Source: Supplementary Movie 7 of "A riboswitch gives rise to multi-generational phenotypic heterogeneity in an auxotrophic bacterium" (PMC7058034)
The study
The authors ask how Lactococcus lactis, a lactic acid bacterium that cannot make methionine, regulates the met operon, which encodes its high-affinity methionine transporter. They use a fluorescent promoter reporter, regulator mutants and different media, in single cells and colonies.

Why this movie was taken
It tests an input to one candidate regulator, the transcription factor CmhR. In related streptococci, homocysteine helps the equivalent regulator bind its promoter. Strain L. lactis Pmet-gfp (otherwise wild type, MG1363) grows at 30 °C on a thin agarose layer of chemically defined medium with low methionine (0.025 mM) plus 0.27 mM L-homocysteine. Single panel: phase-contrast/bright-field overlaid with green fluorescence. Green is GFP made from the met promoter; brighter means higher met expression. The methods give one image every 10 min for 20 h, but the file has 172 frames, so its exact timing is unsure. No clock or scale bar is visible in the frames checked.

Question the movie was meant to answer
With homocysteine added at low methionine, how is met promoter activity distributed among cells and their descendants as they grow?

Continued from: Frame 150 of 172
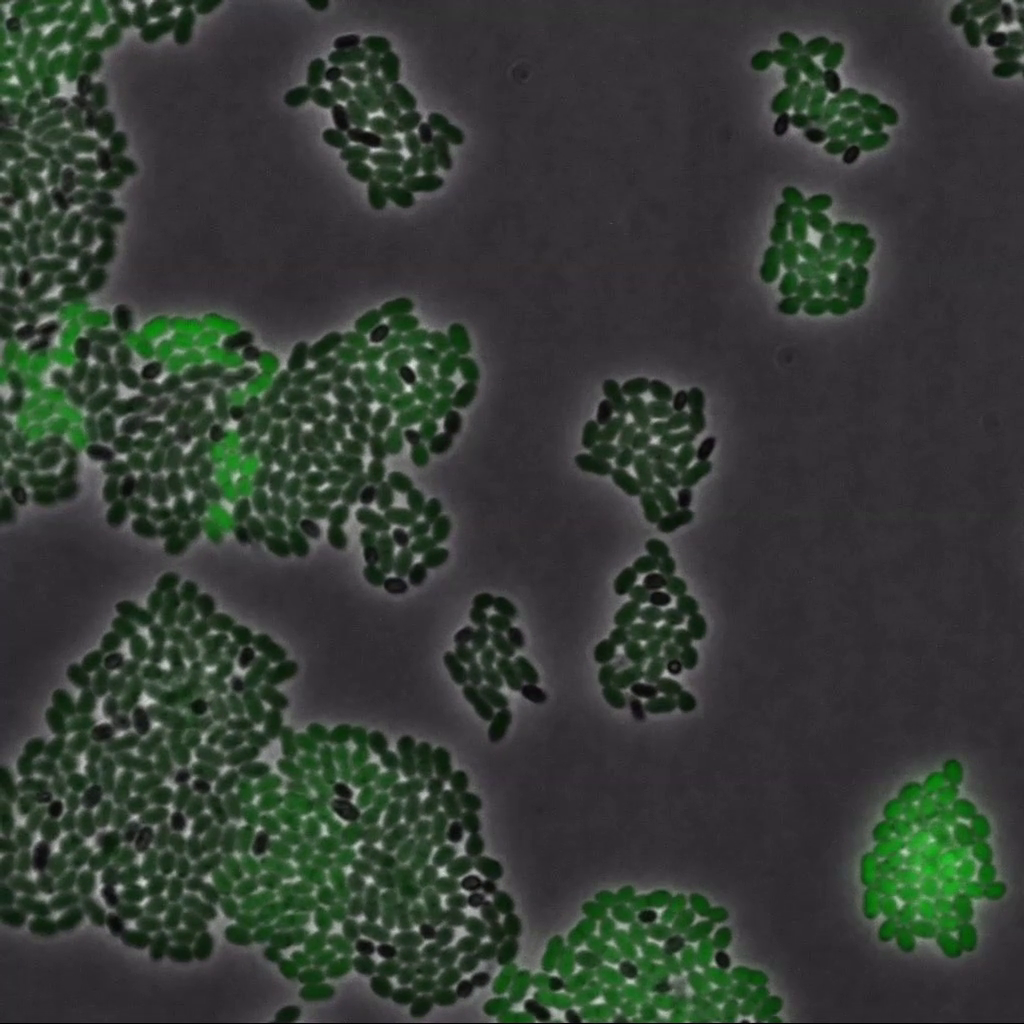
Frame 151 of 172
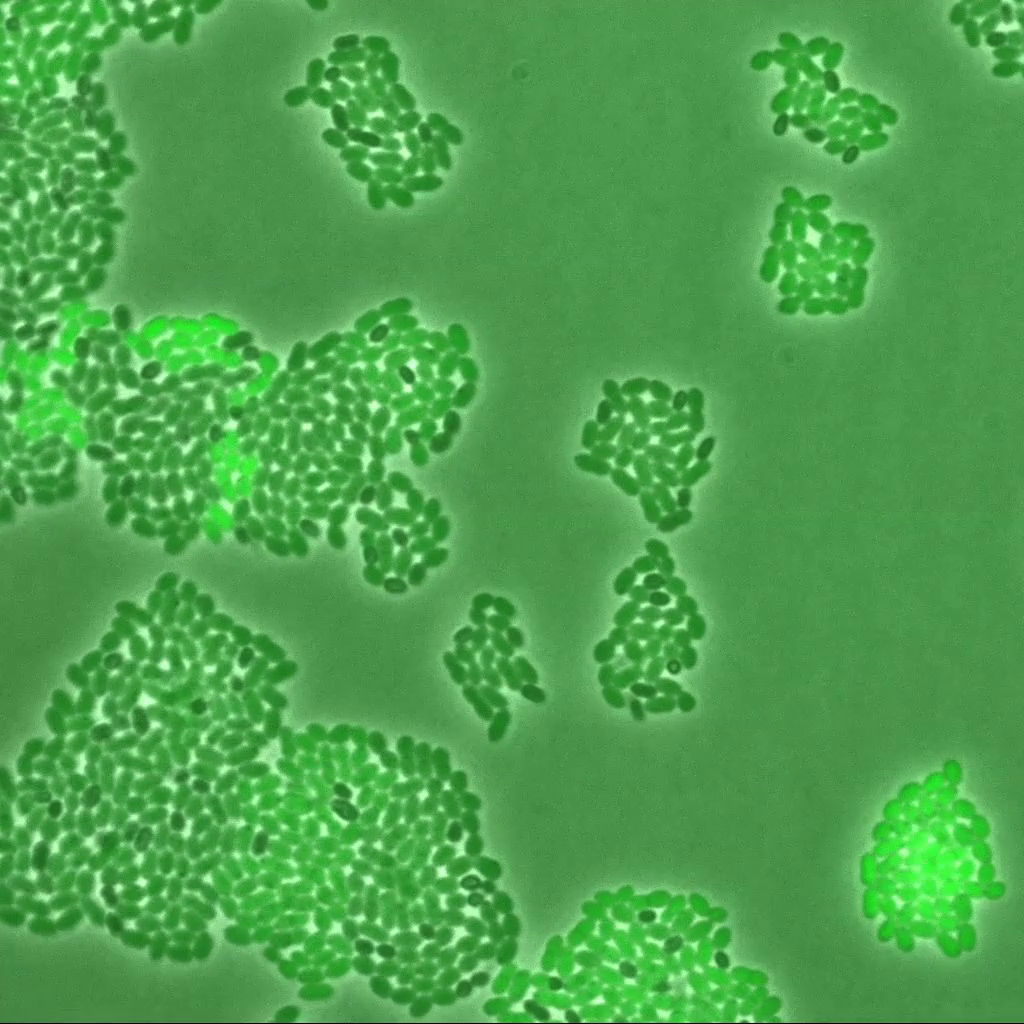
The arrested cells have not changed their met expression: green signal jumps in this one frame across bare agarose and failed cells as well as living ones, so the earlier imaging offset has returned. A late response to homocysteine would brighten living cells only, over many frames, because GFP must be made and mature.

Relative differences still hold. The bright arms and the isolated bright colony stand out, the intermediate lineages are weaker but recognisable, and dim cells touching the bright arms remain dim. Failed cells stay darker than intact dim neighbours, so none has recovered, and the gaps in the broken bright strip remain. No cell has visibly grown or divided.

The dull cell on the inner right side of the square intermediate colony is still darker than its neighbours, so it has not recovered; it did not drop in this frame.

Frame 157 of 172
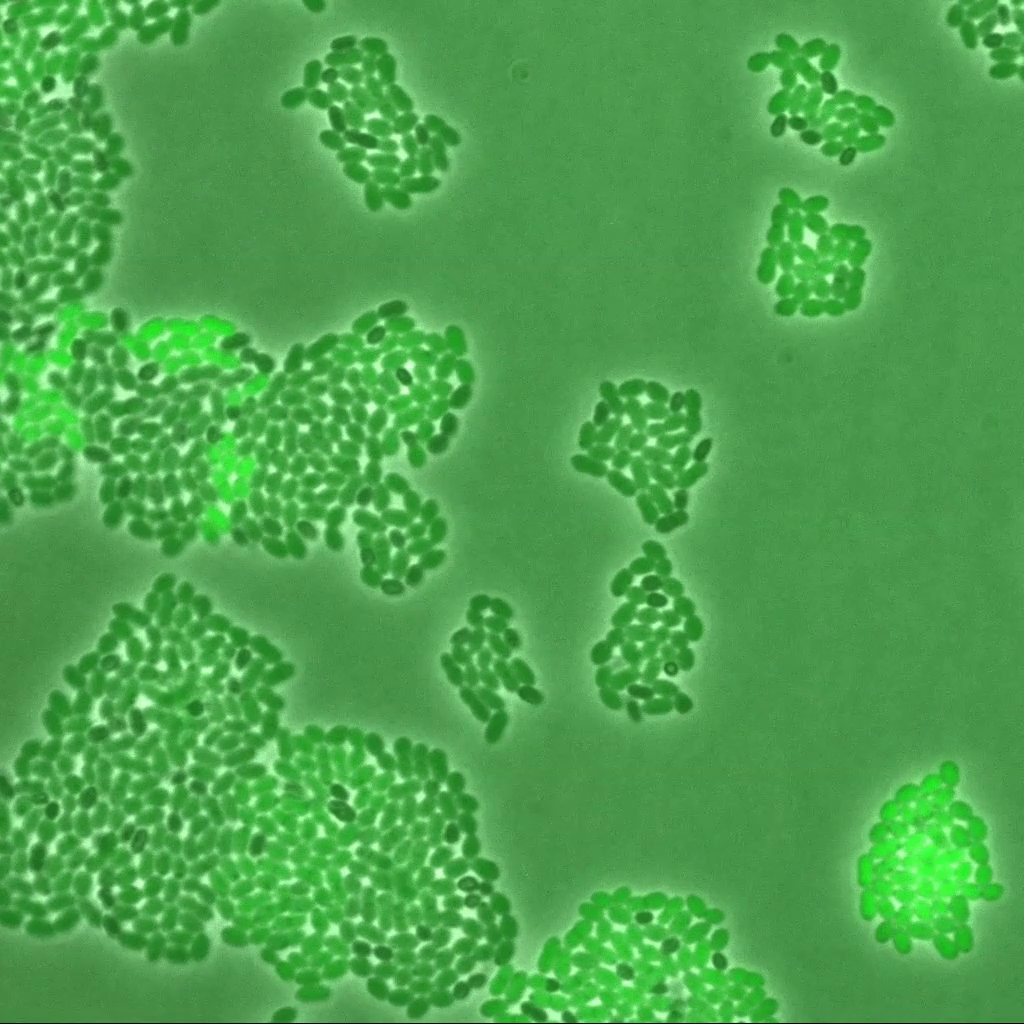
The arrested cells keep failing one at a time, and the strongly met-expressing lineage has lost another member. At the corner of the bright arm, beside cells that had already failed, a clearly GFP-positive cell holds its signal for the first frame or two and then goes dark within about three frames, while the bright cells just below it keep theirs. The raised imaging offset persists throughout, but it cannot darken one cell alone, so abrupt loss of membrane function still fits. Losses now cluster at this corner, perhaps because sister cells share age, reserves or damage, although chance is possible.

The isolated bright colony is no longer untouched: near its lower edge one cell loses about a third of its signal in a single frame, midway through the interval, and then holds there while the cells around it do not change. It has not gone dark, so this is a partial failure. A second cell at the same edge may be starting to darken in the last frame.

A cell in the uppermost small intermediate colony, between others already dark, also fails, as do a few in dim areas. The dull cell in the square intermediate colony stays darker than its neighbours, so it is probably that colony's first loss. The arm's lower tip keeps its GFP. Dim cells against the bright arms have not switched on, so the inherited pattern persists without visible growth or induction.

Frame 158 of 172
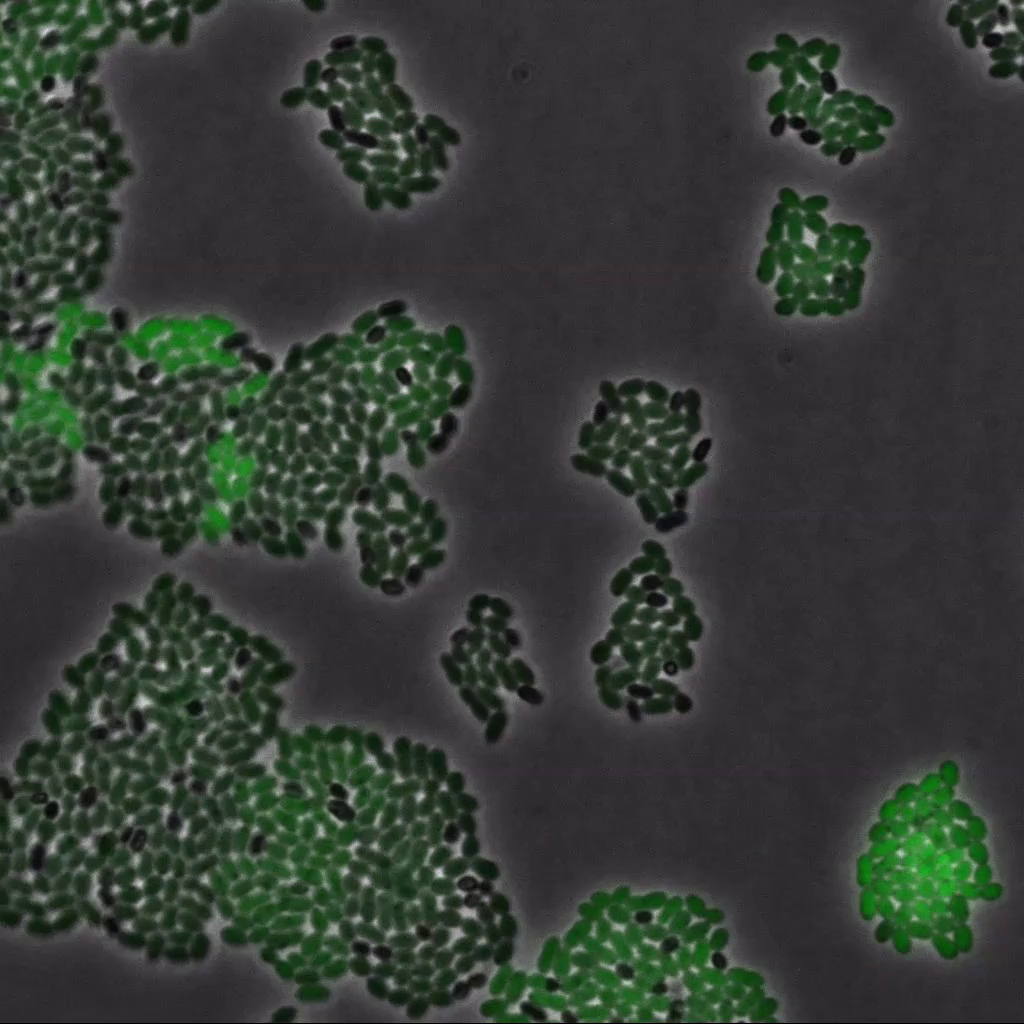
The arrested cells have kept their inherited met expression pattern through this single frame. The green signal falls everywhere at once, bare agarose included, so the imaging offset has cleared; this is neither promoter shutdown nor GFP loss.

With contrast restored, the isolated bright colony is seen to be losing cells: one at its lower edge is now at about half the signal of its neighbours, and the nearby cell that dulled earlier is still only partly bright. High met expression has therefore not spared this colony. The failed cells at the corner of the bright arm are plainly without GFP, while the short bright stretch below them and the lower tip still hold theirs. The dull cell in the square intermediate colony is also dark against its green neighbours, which strengthens the case for that colony's first failure. Other dark cells, such as those along the outer edge of the joined intermediate lineage, stand out more clearly now, but the offset could have hidden when they failed, so I would not date them to this frame.

The rest of the isolated bright colony remains strongly GFP-positive, and dim cells against the bright arms have still not switched on. No cell has visibly grown or divided.

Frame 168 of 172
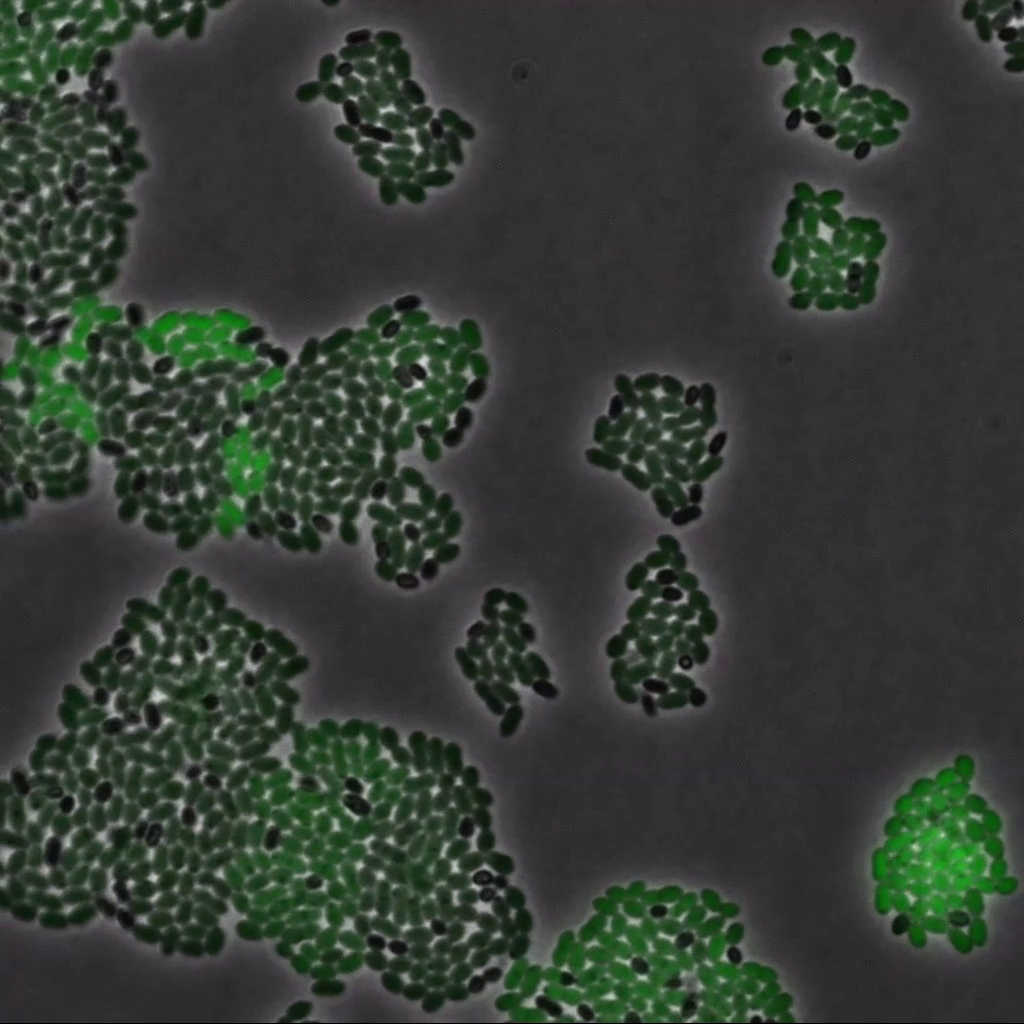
The arrested cells keep failing one at a time, and the two faltering cells of the isolated bright colony have now lost most of their GFP. They fail differently. The one at the lower corner slides down steadily through the interval, while the other holds at its partly dimmed level for several frames and then falls by nearly half within about two. Its colony's earlier escape was therefore probably chance or delay, and strong met expression is not lasting protection. A plateau before the final drop suggests that a cell can lose part of its signal and survive for a while, as with a partial fall in internal pH, before its membrane gives way.

In the intermediate lineage beside the bright arms, a cell next to one already dark turned dark grey partway through the interval, and the first loss in the square colony now seems to have a darkened neighbour. Such pairs fit sisters sharing reserves or damage, though chance remains possible. Several more losses are scattered through the triangular dim colony.

The surviving bright-arm stretches, including the lower tip, hold their GFP, and their dim neighbours remain dim. With no visible growth, this preserves the lineage pattern but says little about current promoter activity.

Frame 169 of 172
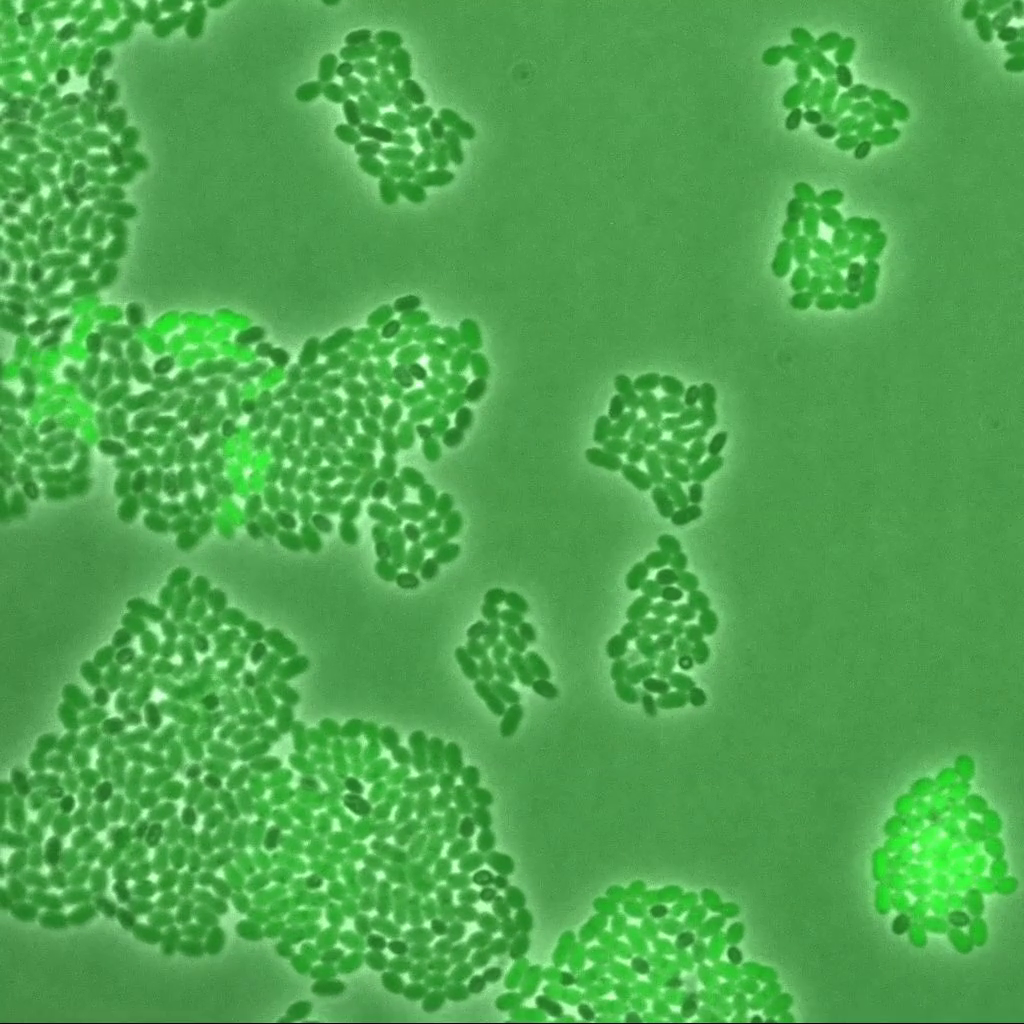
The arrested cells have not changed their met expression over this single frame. Green signal rises at once across bare agarose, failed cells and living cells alike, so the imaging offset has returned. Homocysteine-driven induction would have to build up GFP inside living cells over many frames.

Differences within the frame still hold: the bright arms and isolated bright colony stand out, and the intermediate lineage keeps its border with the triangular dim colony. The two failed cells at the isolated bright colony's lower edge remain much darker than their neighbours, which supports their loss. No cell has visibly moved, grown or divided, and I see no clear new failure.

Within the triangular dim colony, a small patch around one failed cell is slightly greener than its surroundings, but it was already so in the previous frame. Its blurred outlines suggest overlapping cells, so it is weak evidence that a dim cell has switched on.

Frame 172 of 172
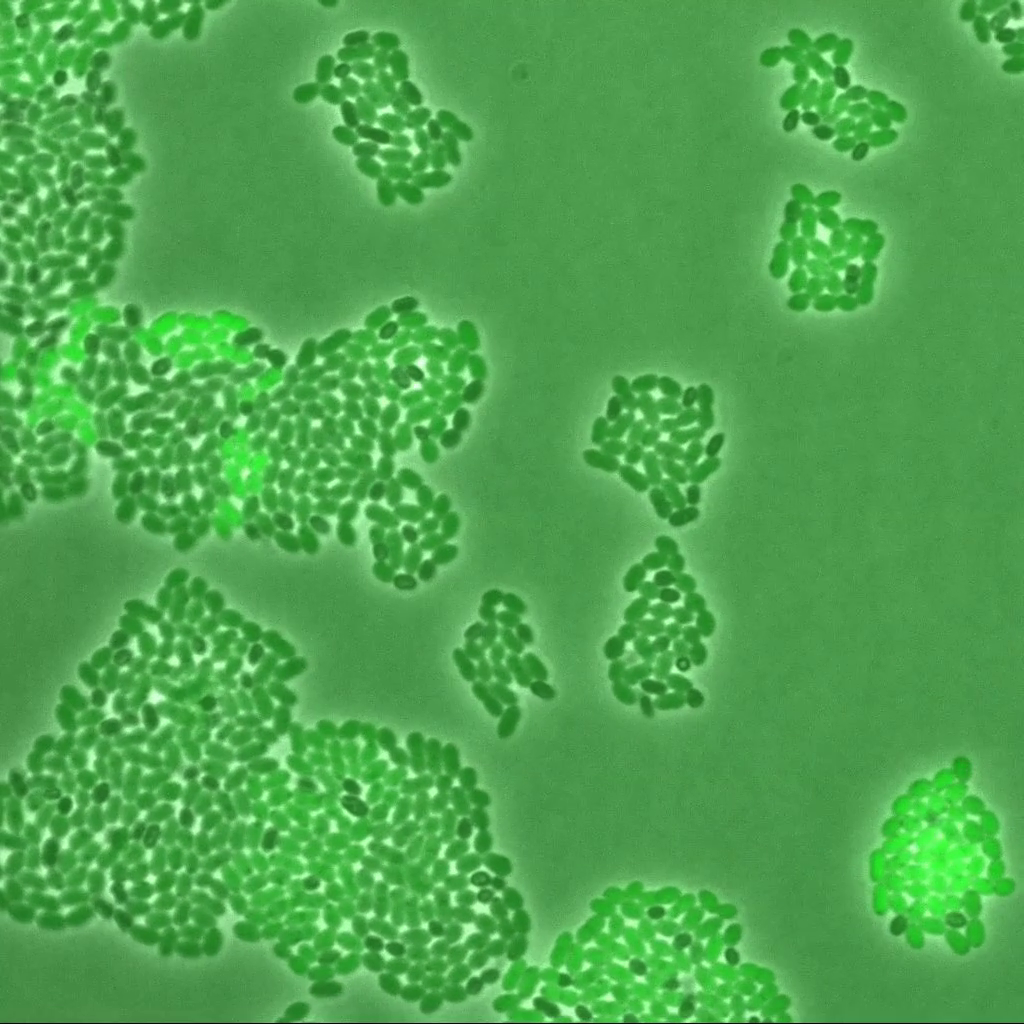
The arrested cells end the movie with the met expression pattern their lineages built during growth. Over these last frames no cell visibly grows, divides or switches on, and I can confirm no new failure. A cell just below the short bright stretch of the broken strip may have darkened, but the raised imaging offset persists, so I would not count it. The bright arms and isolated bright colony remain distinct, intermediate lineages keep their borders, and dim cells touching the arms are still dim.

Across the movie, expression stayed mixed and was largely inherited, even where lineages shared medium. All classes, dim ones included, gained GFP together late in growth, but none of the dim lineages reached the bright state. Homocysteine at this dose therefore did not drive every cell on during growth. The regulator may not be limiting, homocysteine may not reach it, or another control may set the state, perhaps in the operon's leader. A companion movie at the same methionine without homocysteine is also mixed, so the mixture does not depend on it; but that field was prepared and displayed differently, so the two cannot show whether homocysteine changed the proportion or brightness of bright lineages.

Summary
*L. lactis* cannot make methionine, so it depends on the transporter encoded by the met operon. These cells expressed that operon at several levels, and each lineage largely passed its level on. Times assume 10 min per frame and are uncertain.

At frame 1, most founders were dim, several pairs and a cluster were intermediate, and two chains were very bright. All classes grew into microcolonies, by about four to five doublings (roughly one every 13 to 14 frames), and had nearly stopped by frame 62 (about 10 h). To about frame 20 every class faded, but by far less than dilution alone would cause, so bright and intermediate lineages were making new GFP. From about frame 38 to 53 all classes gained signal. Dim lineages rose about 1.4- to 1.8-fold from their level at frame 23, even in small isolated colonies, while a dead cell on a dim colony did not.

All classes faded after about frame 53, starting as growth ended and continuing through arrest. With almost no growth, dilution cannot explain it; acidification, photobleaching or GFP breakdown could, without promoter shutdown. From frame 71 to 168 (12–28 h), scattered cells in every class lost GFP. Field-wide rises in green at frames 143–144, 151–157 and 169–172 were imaging offsets; they occur at the same points in the companion movie with 1 mM methionine.

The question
With homocysteine at low methionine, met promoter activity stays divided: most lineages are dim, some intermediate and a few very bright. Descendants largely keep their founder's level. Dim lineages drift up modestly together late in growth, but none visibly jumps to the bright state, even against bright cells in shared medium.

For this field during growth, the movie answers clearly; frames 1, 23, 38, 45, 50 and 62 show it. Later frames mainly show the pattern persisting in arrested cells. Display saturation and few founders limit any claim about whether the distribution is bimodal or graded.

It does not isolate what homocysteine does. The companion movie at the same methionine without homocysteine is also mixed, and its lineages also brighten late in growth, so neither feature needs homocysteine. That field started and was displayed differently, so a change in the fraction or brightness of bright lineages cannot be judged, and uptake was not tested. With 1 mM methionine plus the same homocysteine, bright, intermediate and dim lineages again coexist.

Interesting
1. Dim lineages all gained GFP together late in growth. In the companion movie with 1 mM methionine plus homocysteine, isolated dim colonies stayed nearly flat while growing. Falling methionine could therefore be raising expression gradually in every cell, on top of an inherited state. Sure of the rise; unsure of the cause, because those colonies stopped growing earlier and at smaller size. Measure unsaturated GFP per cell with a constitutive second reporter while methionine is held constant by flow.

2. Two founder groups contain adjacent bright and dim chains or chain halves. If these cells are close relatives, some switched during preculture, so switching is rare but not absent; chance attachment is possible. The paper's caption for another low-methionine movie reports a few dim cells switching on. Moderately sure. Track lineages from single cells through preculture to measure switching rates.

3. After arrest, single cells lose GFP while neighbours keep it, in bright and dim lineages, sometimes beside earlier failures. Some go dark within two or three frames; at least three bright cells fell partly, held for about ten to twenty frames, then fell again. A partial fall in internal pH followed by membrane failure could do this: in this species, sugar-starved stationary cells cannot hold a pH gradient, and GFP dims with acid (PMC8719527). I am sure of the losses and of the steps in those cells, unsure of the cause, and the clustering may be chance. Test with propidium iodide, a pH sensor, buffered medium, and lineage-based statistics.

